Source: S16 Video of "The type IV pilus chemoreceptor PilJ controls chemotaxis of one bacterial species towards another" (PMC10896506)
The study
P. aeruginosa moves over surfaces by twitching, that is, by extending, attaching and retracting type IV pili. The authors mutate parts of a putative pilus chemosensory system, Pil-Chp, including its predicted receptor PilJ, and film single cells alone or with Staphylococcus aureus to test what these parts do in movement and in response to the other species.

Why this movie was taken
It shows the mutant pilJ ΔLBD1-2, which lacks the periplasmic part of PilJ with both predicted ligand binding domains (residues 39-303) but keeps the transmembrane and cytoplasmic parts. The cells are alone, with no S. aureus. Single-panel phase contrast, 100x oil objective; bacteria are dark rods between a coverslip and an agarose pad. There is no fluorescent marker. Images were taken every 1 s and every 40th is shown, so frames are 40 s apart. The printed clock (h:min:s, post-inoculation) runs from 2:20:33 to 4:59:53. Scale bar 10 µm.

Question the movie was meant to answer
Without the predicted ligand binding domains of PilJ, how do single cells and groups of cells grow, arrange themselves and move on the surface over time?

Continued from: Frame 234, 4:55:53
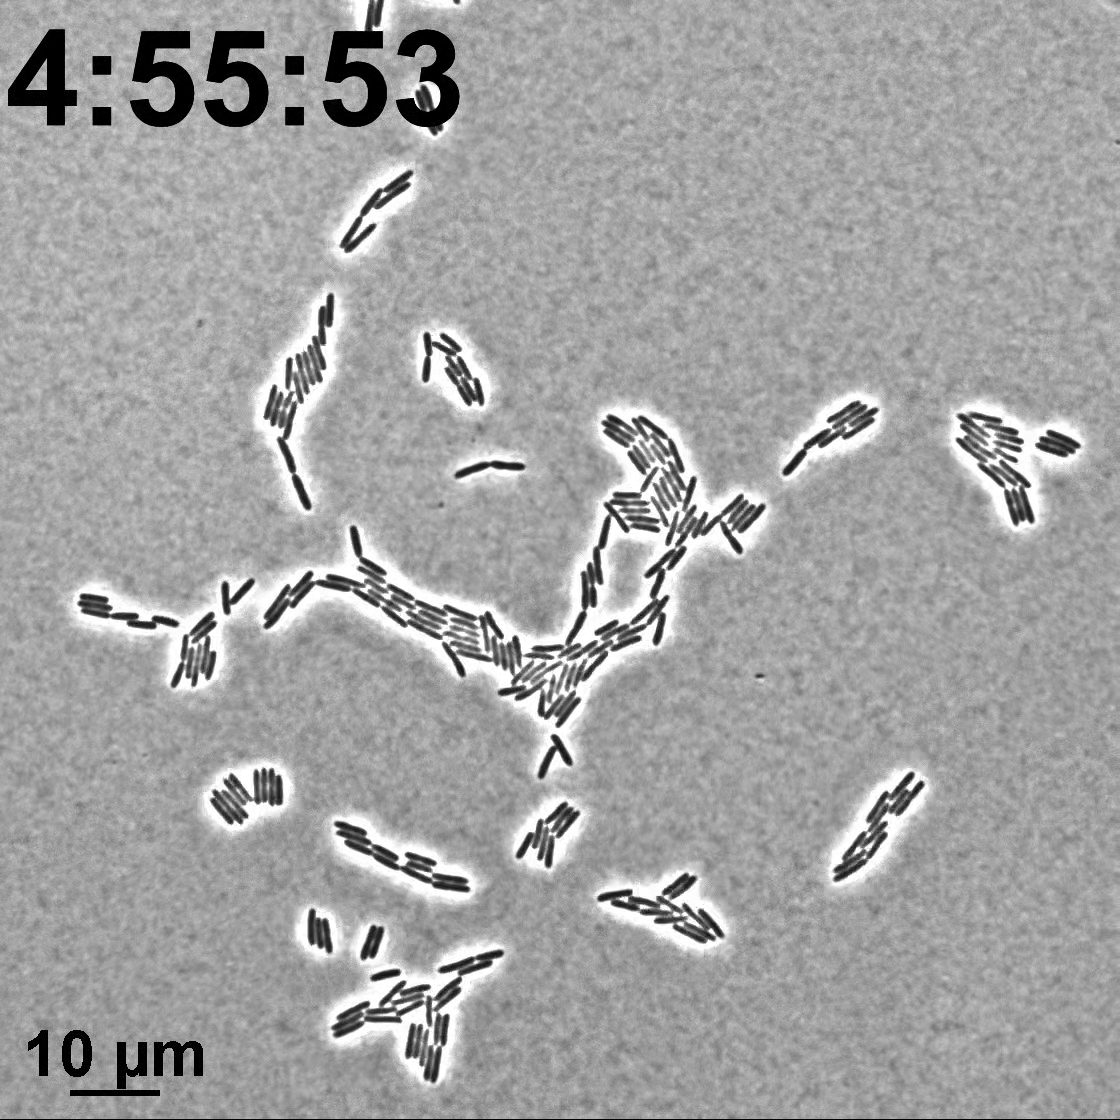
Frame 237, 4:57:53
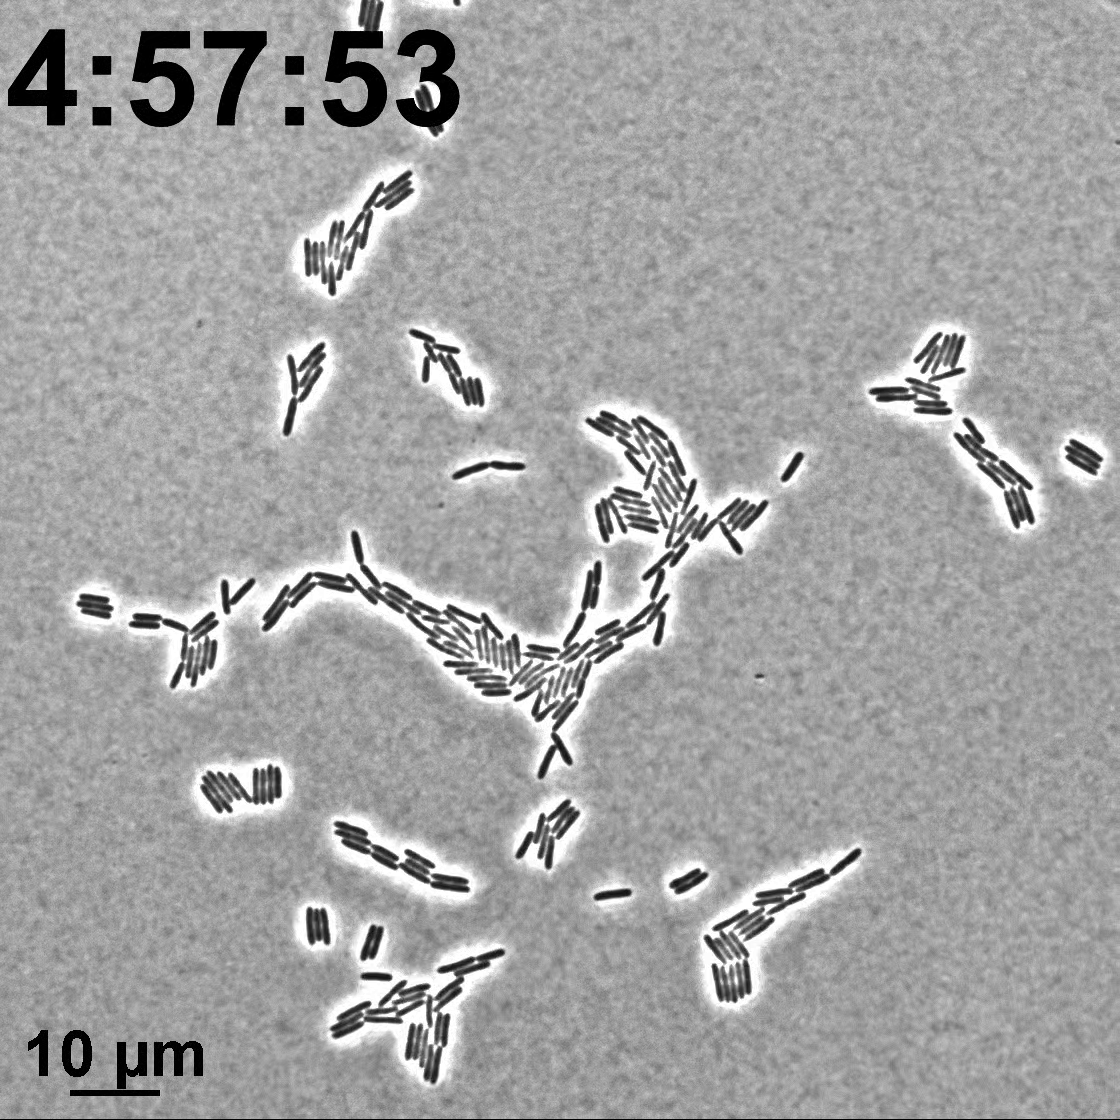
The mutant cells undo the ring within minutes and exchange rods between groups elsewhere. After 4:57:13 the newer bridge snaps: its upper rods withdraw into the packet, while two or three stay attached to the raft, as expected from opposing pulls. The raft's outer arm thins as its core thickens, so rods probably slide inward by pilus pulling, with growth adding little so quickly.

The former fast raft's lower half keeps its heading at about 10 µm/min and by 4:57:13 joins the packet that had left the five-rod group's place. That packet also shifts about 5 µm toward it, shedding a single rod and a pair, before the merged group stalls in a bend.

At the colony's far edge, about seven rods leave one behind, reach the upper half of the former fast raft and pull apart as a larger group, apparently having gained rods. The upper group relinks by 4:56:33 with the rods around the isolated pair, then splits and leaves about six rods behind. That pair is now enclosed but has hardly moved, so company has not yet carried it off. The other isolated pair stays put.

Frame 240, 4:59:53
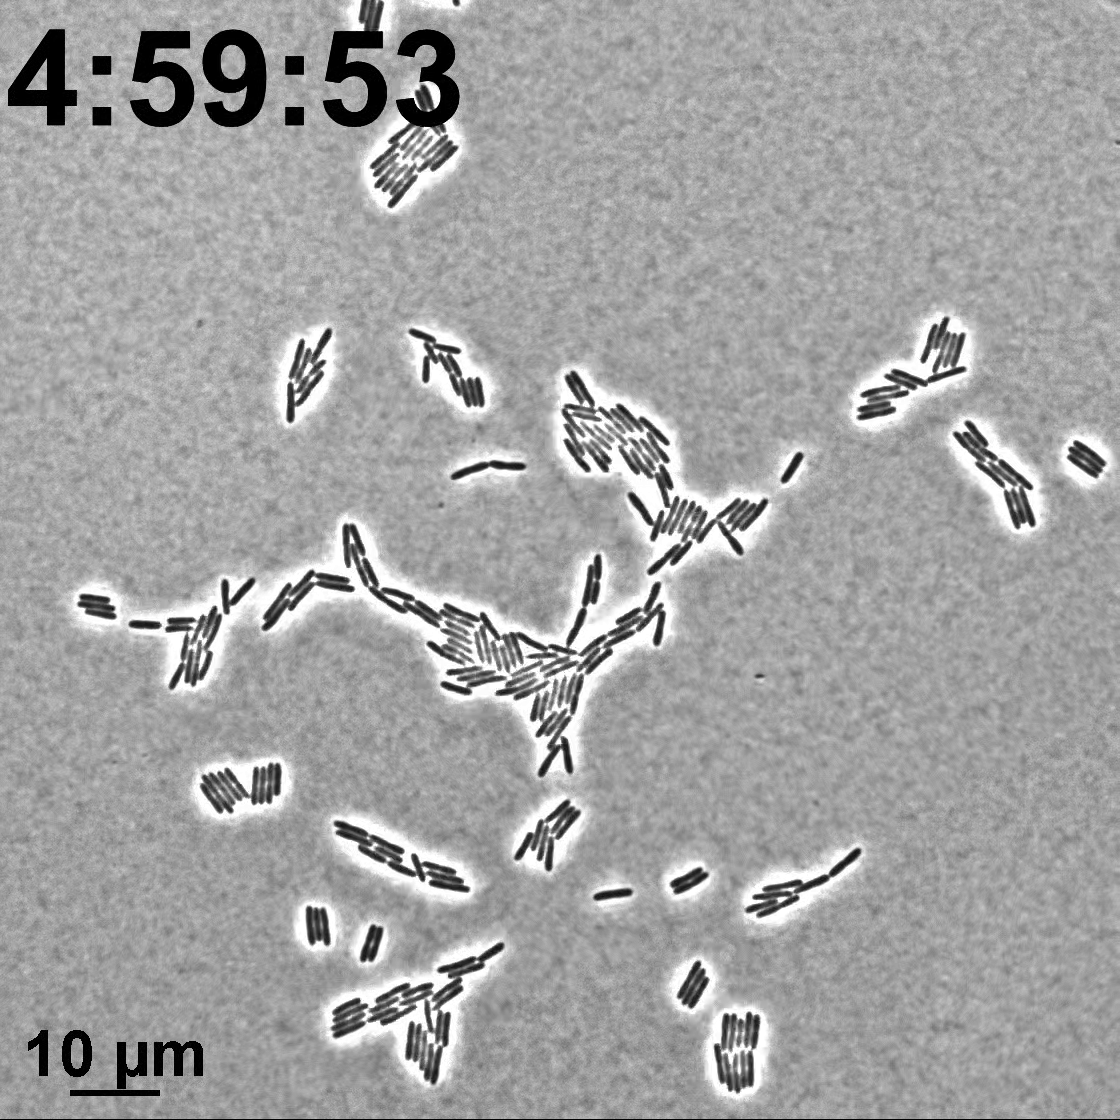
The mutant cells end the movie still trading partners, with one group packing and leaving as another tears apart. The upper group's splayed rods align side by side by 4:58:33, draw in a trailing rod, and travel about 10 µm lengthwise toward rods at the edge. The long-isolated pair they had enclosed goes too, since its place is empty by 4:59:13, so it was carried by neighbours or began pulling with them. The merged bent group splits at its bend: the lower block slides off, leaving about three rods, while the chain's far tip stays put, again fitting opposing pulls. Beside the raft, two splayed lobes fold into one aligned block joined by a thin link, as the packet's last bridge to the raft parts.

Over the whole movie, growth continues, and an initially cohesive raft becomes a shifting network of groups. PilJ's periplasmic region is therefore probably dispensable for pilus-driven movement. Travel remains mostly collective, and the one pair still isolated stays put. Whether losing the ligand binding domains causes this grouping needs wild-type cells for comparison.

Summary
The pilJ ΔLBD1-2 cells grow as one raft, then move as groups that repeatedly break, join and exchange members. About 16 rods at 2:20:33 become roughly 250 by 4:59:53, mostly by division, although some enter from outside. Until about 2:54 the raft spreads slowly, and elongation could explain most of that. From about 2:55 packets cross open surface, mostly at 2–5 µm/min and at most about 7, pausing and turning. After about 4:10 the fastest packets reach 10–14 µm/min, and from then on chains snap and groups reconnect repeatedly.

Growth cannot carry detached cells this way. The likely engine is type IV pili that extend, attach to the surface or neighbours, and retract. Cells pulling the same way would move a group, and cells pulling in opposite directions would stretch and snap it. Side contacts probably keep rods aligned. Pili were not visible, so this mechanism is inferred.

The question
The movie answers this partly. It shows clearly that the mutant grows, divides and moves actively. The raft at 2:20:33 is cohesive, separate packets and a thin chain are present at 3:50:33, and branched, changing networks appear at 4:29:13, 4:51:53 and 4:59:53. Travel is mostly collective. Single rods are usually left behind, though some move alone: one crossed about 5 µm after 4:27:53 and another crossed a gap by 4:43:53. The periplasmic region therefore seems dispensable for movement itself. Other deletions within it are reported to leave cells nearly non-motile [PMC12632253], so the exact residues removed matter.

Wild type alone also expands in rafts in other work [PMC6910820]. In this study's wild-type monoculture movie the colony stays one compact mass, holding about 95% or more of the cell area, with small groups and single cells leaving its edge mainly late. The mutant instead breaks early into travelling packets. That suggests a looser colony without the domains, but one movie of each cannot settle it. Without S. aureus, this movie says nothing about response to that species.

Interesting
1. Most isolated cells grow without travelling, but isolation is not always permanent. One cell near the colony's centre at 4:29:13 is apparently a daughter pair in the same place at 4:59:53. The upper pair held its place when rods joined it at 4:55:13, then went with the group by 4:59:13. The first stranded rod divided, was joined by a neighbour, and one daughter left by 3:39:53. Such cells may have inactive pili, adhere firmly or need neighbours. Confidence is low, with so few cells. Labelling pili and tracking many isolated cells would test this.

2. Top speed roughly doubles after 4:10. Rising cAMP or pilus number, crowding, or a surface changed by secreted products could cause this. The rise is clear here, but the cause is open. A cAMP reporter, pilus counts and fresh cells placed on a used pad would separate these.

3. Aligned packets travel fast, whereas splayed groups often stall. Alignment may add up the pulls, or shared pulling may create it. I am moderately sure of the association. Tracking which comes first, with labelled pili and inducible PilT, would test it.

